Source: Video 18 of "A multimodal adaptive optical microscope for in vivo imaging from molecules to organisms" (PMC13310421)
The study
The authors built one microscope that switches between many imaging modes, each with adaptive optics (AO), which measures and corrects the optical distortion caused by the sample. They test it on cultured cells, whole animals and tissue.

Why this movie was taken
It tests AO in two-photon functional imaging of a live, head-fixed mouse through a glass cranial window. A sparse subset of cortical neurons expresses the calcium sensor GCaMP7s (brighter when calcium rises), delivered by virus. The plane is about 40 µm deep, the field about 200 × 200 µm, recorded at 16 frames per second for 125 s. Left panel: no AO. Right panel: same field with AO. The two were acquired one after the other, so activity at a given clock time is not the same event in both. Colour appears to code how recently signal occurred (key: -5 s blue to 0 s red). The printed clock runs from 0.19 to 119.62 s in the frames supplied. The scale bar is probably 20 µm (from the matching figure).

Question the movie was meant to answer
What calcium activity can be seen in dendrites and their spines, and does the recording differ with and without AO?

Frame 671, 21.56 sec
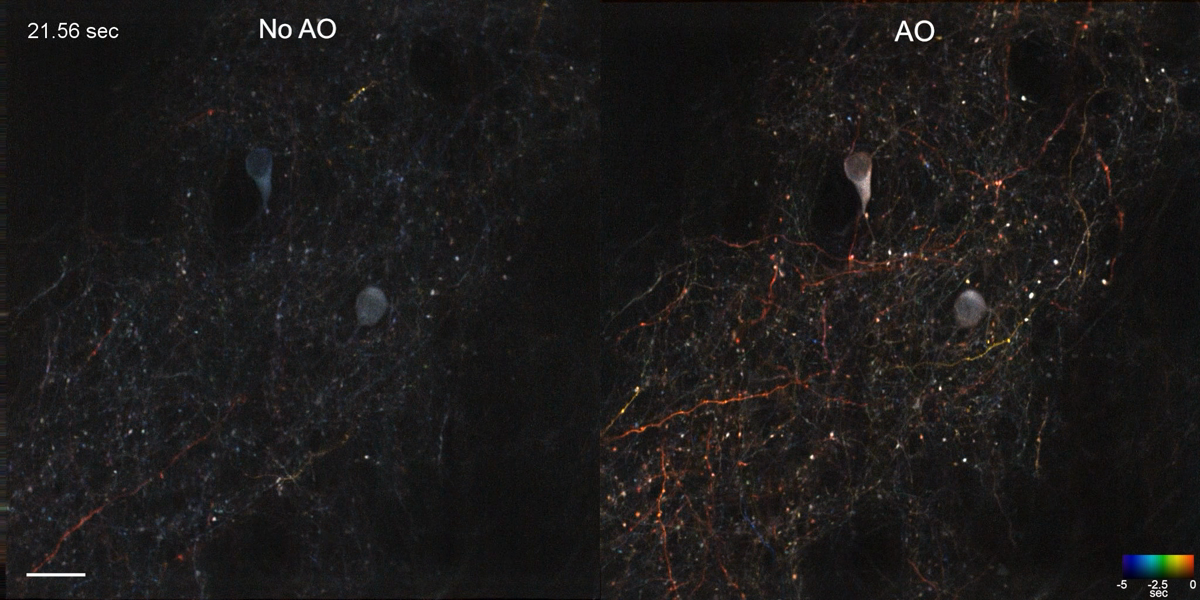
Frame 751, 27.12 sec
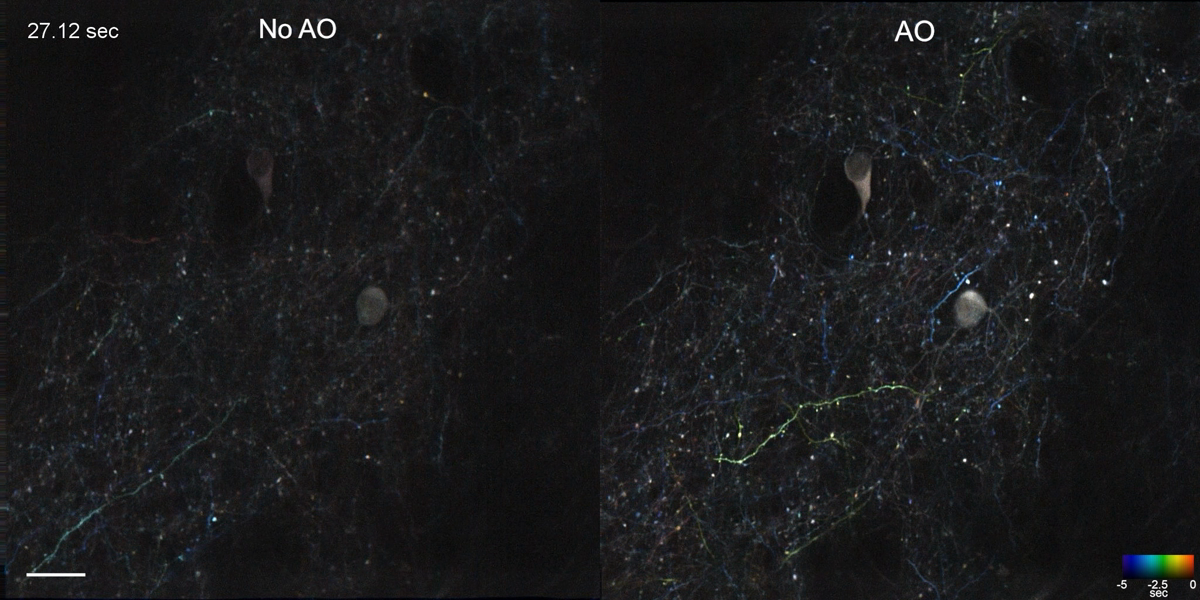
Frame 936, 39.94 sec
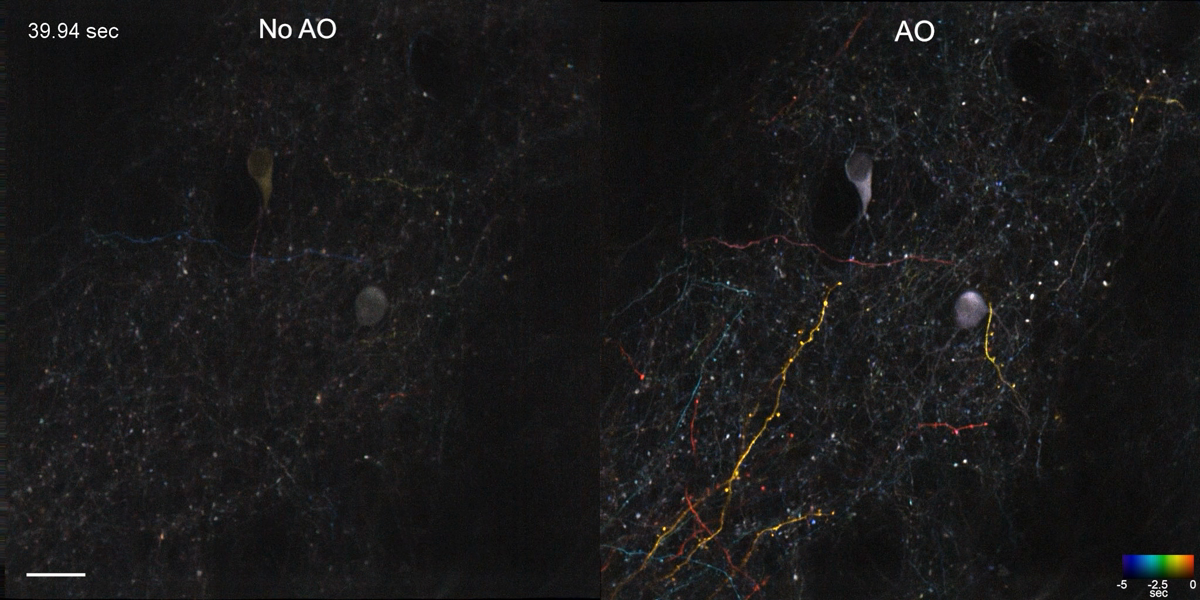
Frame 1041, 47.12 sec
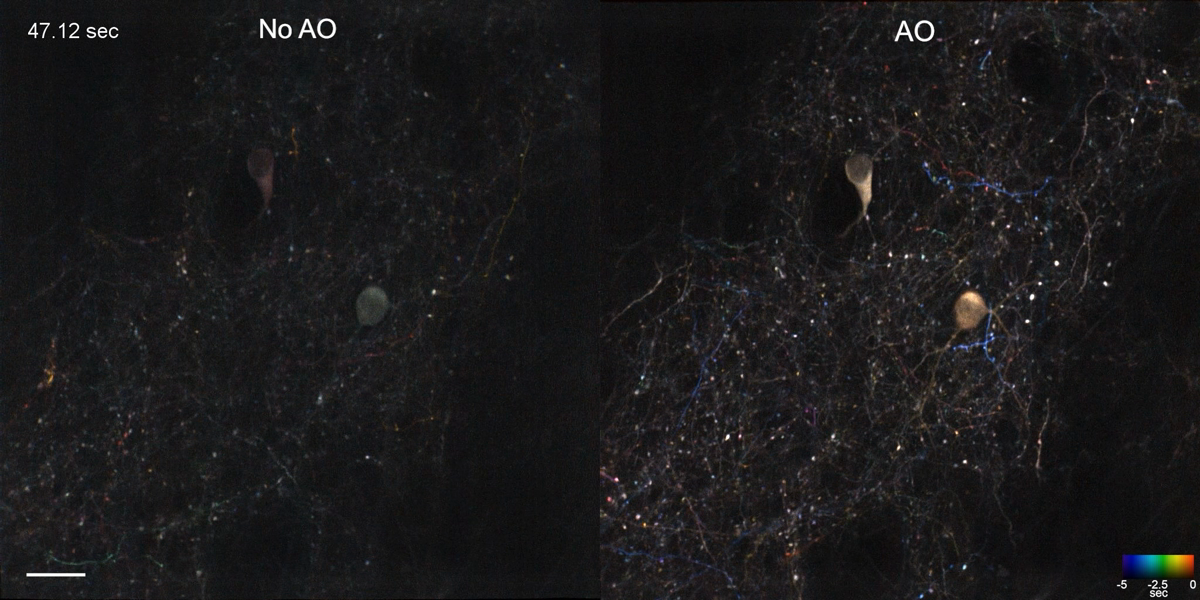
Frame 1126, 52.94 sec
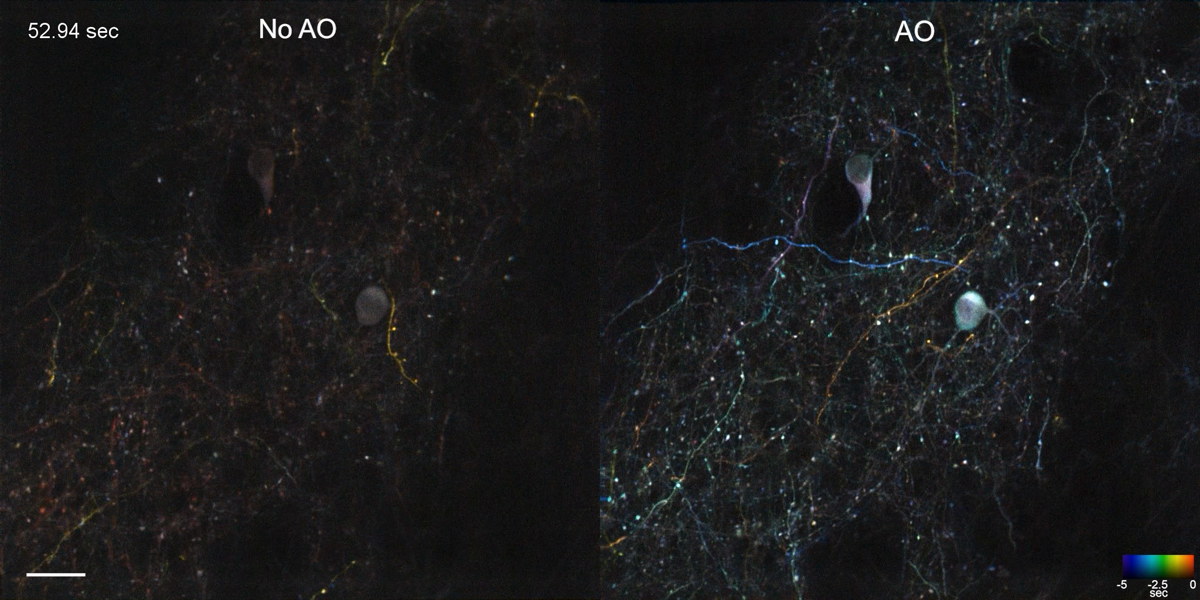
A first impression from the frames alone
Network-wide calcium bursts come closer together up to the tissue movement, then become sparse. Seen, using the burst times in the notes: peaks near 21, 33, 43, 50, 55 and 58 s, so intervals shorten through about 12, 10, 7, 5 and 3 s. The largest burst coincides with the sideways tissue shift at about 57.5-59.5 s. Afterward only weaker shared rises are noted until about 89 s. The notes list the times but not the shortening. Inference: arousal or motor preparation may build over tens of seconds and end in a movement followed by a quieter state. This is one sequence with hand-picked peaks, and the 12-21 s interval (about 9 s) does not fit the trend, so chance is a serious alternative.

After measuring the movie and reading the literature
Brain bursts quicken abruptly before a small shift
In one two-minute recording of mouse cortex, field-wide calcium bursts came about every 10 seconds, then about every 4 seconds and larger, until the tissue slipped by about half a micrometre, but 10 of 11 equally widespread bursts came without such a slip, so this single sequence does not show a build-up to movement.

The needed tests, repeated movements with pupil, face, body or EEG recording, cannot be run here. The sequence occurs once, and its interval trend fails correction for looking elsewhere (p=0.43-0.98). That test is weak: even a perfect ramp reaches only p=0.05.

What is seen. Neurites and puncta across the AO field brighten together in discrete bursts. Patches follow one another (median r 0.74), dim pixels show the same peaks, and unlabelled areas barely follow. The movie paints five seconds at once in colour; unmixing with its own colour bar predicted the unused green channel at r=0.99.

At medium thresholds nine bursts run up to 58 s, with intervals of about 9, 9, 12, 9, then 4, 4, 4, 3 s. A step fits better than a ramp (residual 7.7 against 28.1), but it moves from 42 to 30 s, then nearly vanishes, as the threshold falls. Size grows from 0.43 to 1.07 in display units while the level between bursts stays flat until 52.7 s. Fast and growing bursts into the largest peak are rare in surrogates (p=0.008), a statistic chosen after seeing the data; a run of short intervals alone is common (p=0.43-0.74).

The shift is vertical. The image creeps about 4 pixels over 57 s, recoils about 1.6, then creeps back. It is non-rigid and the resting picture changes across it, so the size of the last burst may be partly optical. Its start cannot be ordered against that burst.

The control matters most. Of 11 bursts engaging at least half the patches, one has a shift above 0.65 pixels: 1 of 5 with AO, 0 of 6 without. Registration recovers an injected 1.6-pixel shift in 5 of 5 tests. Against my reading, four No-AO bursts carry sideways steps of 0.36-0.62 pixels, so slight movement may accompany some bursts.

What is untested is cause. A photograph shows an isoflurane nose cone at this station and the table lists a heating pad for this movie, but the state of the animal is not given for Video 18. Coherent neuropil over 200 um, stronger under light anaesthesia, is known (PMC5519560), as are bursts whose lengths follow anaesthetic depth (PMC13333928). The figures and passages examined do not report burst timing.

My reading, for this recording only: irregular network bursting with one dense cluster, about 65%; a true crescendo-release cycle, about 8%.

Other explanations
1. Change of anaesthetic depth or partial emergence ending in a twitch: ~15%. For: nose cone; burst and suppression lengths track depth (PMC13333928). Against: movement looks like recoil of drift; anaesthetic state of Video 18 not stated. Test needed: anaesthetic record or EEG; cannot be run.
2. Awake arousal or motor build-up over tens of seconds (first reader): ~10%. For: order of events; largest burst and recoil nearly coincide; small steps with four No-AO bursts. Against: no behaviour recorded, 10 of 11 widespread bursts without a comparable shift, a step rather than a ramp, n=1. Test needed: pupil, face and body recording over repeated movements; cannot be run.
3. Focus change, motion or offset produces the run: ~7%. For: dy drifts throughout the run-up; the slip is non-rigid (-0.7 to -2.1 px); trough images correlate 0.80-0.88 before the slip and 0.69-0.76 across it, so the size of the 58 s burst may be partly optical. Against: troughs return to baseline until 52.7 s; background hardly follows. No axial data exist.
4. Display artefact of the 5 s colour window: ~3%. It delays and blurs by ~1 s; unmixing keeps the bursts.

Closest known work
Nearest, PMC5519560 (opened in passages): mouse V1 layer 2/3 neuropil calcium; stimulus-independent neuropil fluctuations coherent to at least 200 um, stronger under light anaesthesia (0.7% isoflurane, nose cone, heating pad) than in quiet wakefulness. Same: field-wide shared neuropil activity on this scale. Differs: visual stimulation, no burst intervals, no run-up to movement.
PMC4830828 (opened in passages): two-photon calcium in mouse barrel cortex; 1.5-2% isoflurane raises synchrony without changing event number significantly. Differs: somata, known dose, no movement-aligned run.
PMC13333928 (opened in passages): isoflurane burst suppression in mouse; bursts shorten and suppression lengthens as anaesthesia deepens, reversing in recovery. Differs: cortex-wide, ECoG and pupil, minutes not 15 s.
PMC10238096 (opened in passages): cholinergic and noradrenergic axons rise at whisking and in the second before walking. Differs: other axons, recorded behaviour, not tens of seconds.
PMC7835516 (search listing only): isoflurane burst suppression imaged in rat.
Left as new: only one unreplicated switch from ~10 s to ~4 s spacing before a slip.

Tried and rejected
Gradual shortening: not supported, a step fits better and the result varies with threshold. Slow offset or focus change as source of bursts up to 55 s: rejected. Display lag: rejected by colour unmixing. Motion as source of most bursts: rejected, except that the size of the last burst may be affected. Order of burst and slip: not resolvable, both are read through a ~2 s window and start within ~1 s. Look-elsewhere trend test: underpowered, so its null result is weak evidence. Automatic scale-bar measurement failed (0 px), so micrometres come from the stated field size. First shift script failed and was replaced.

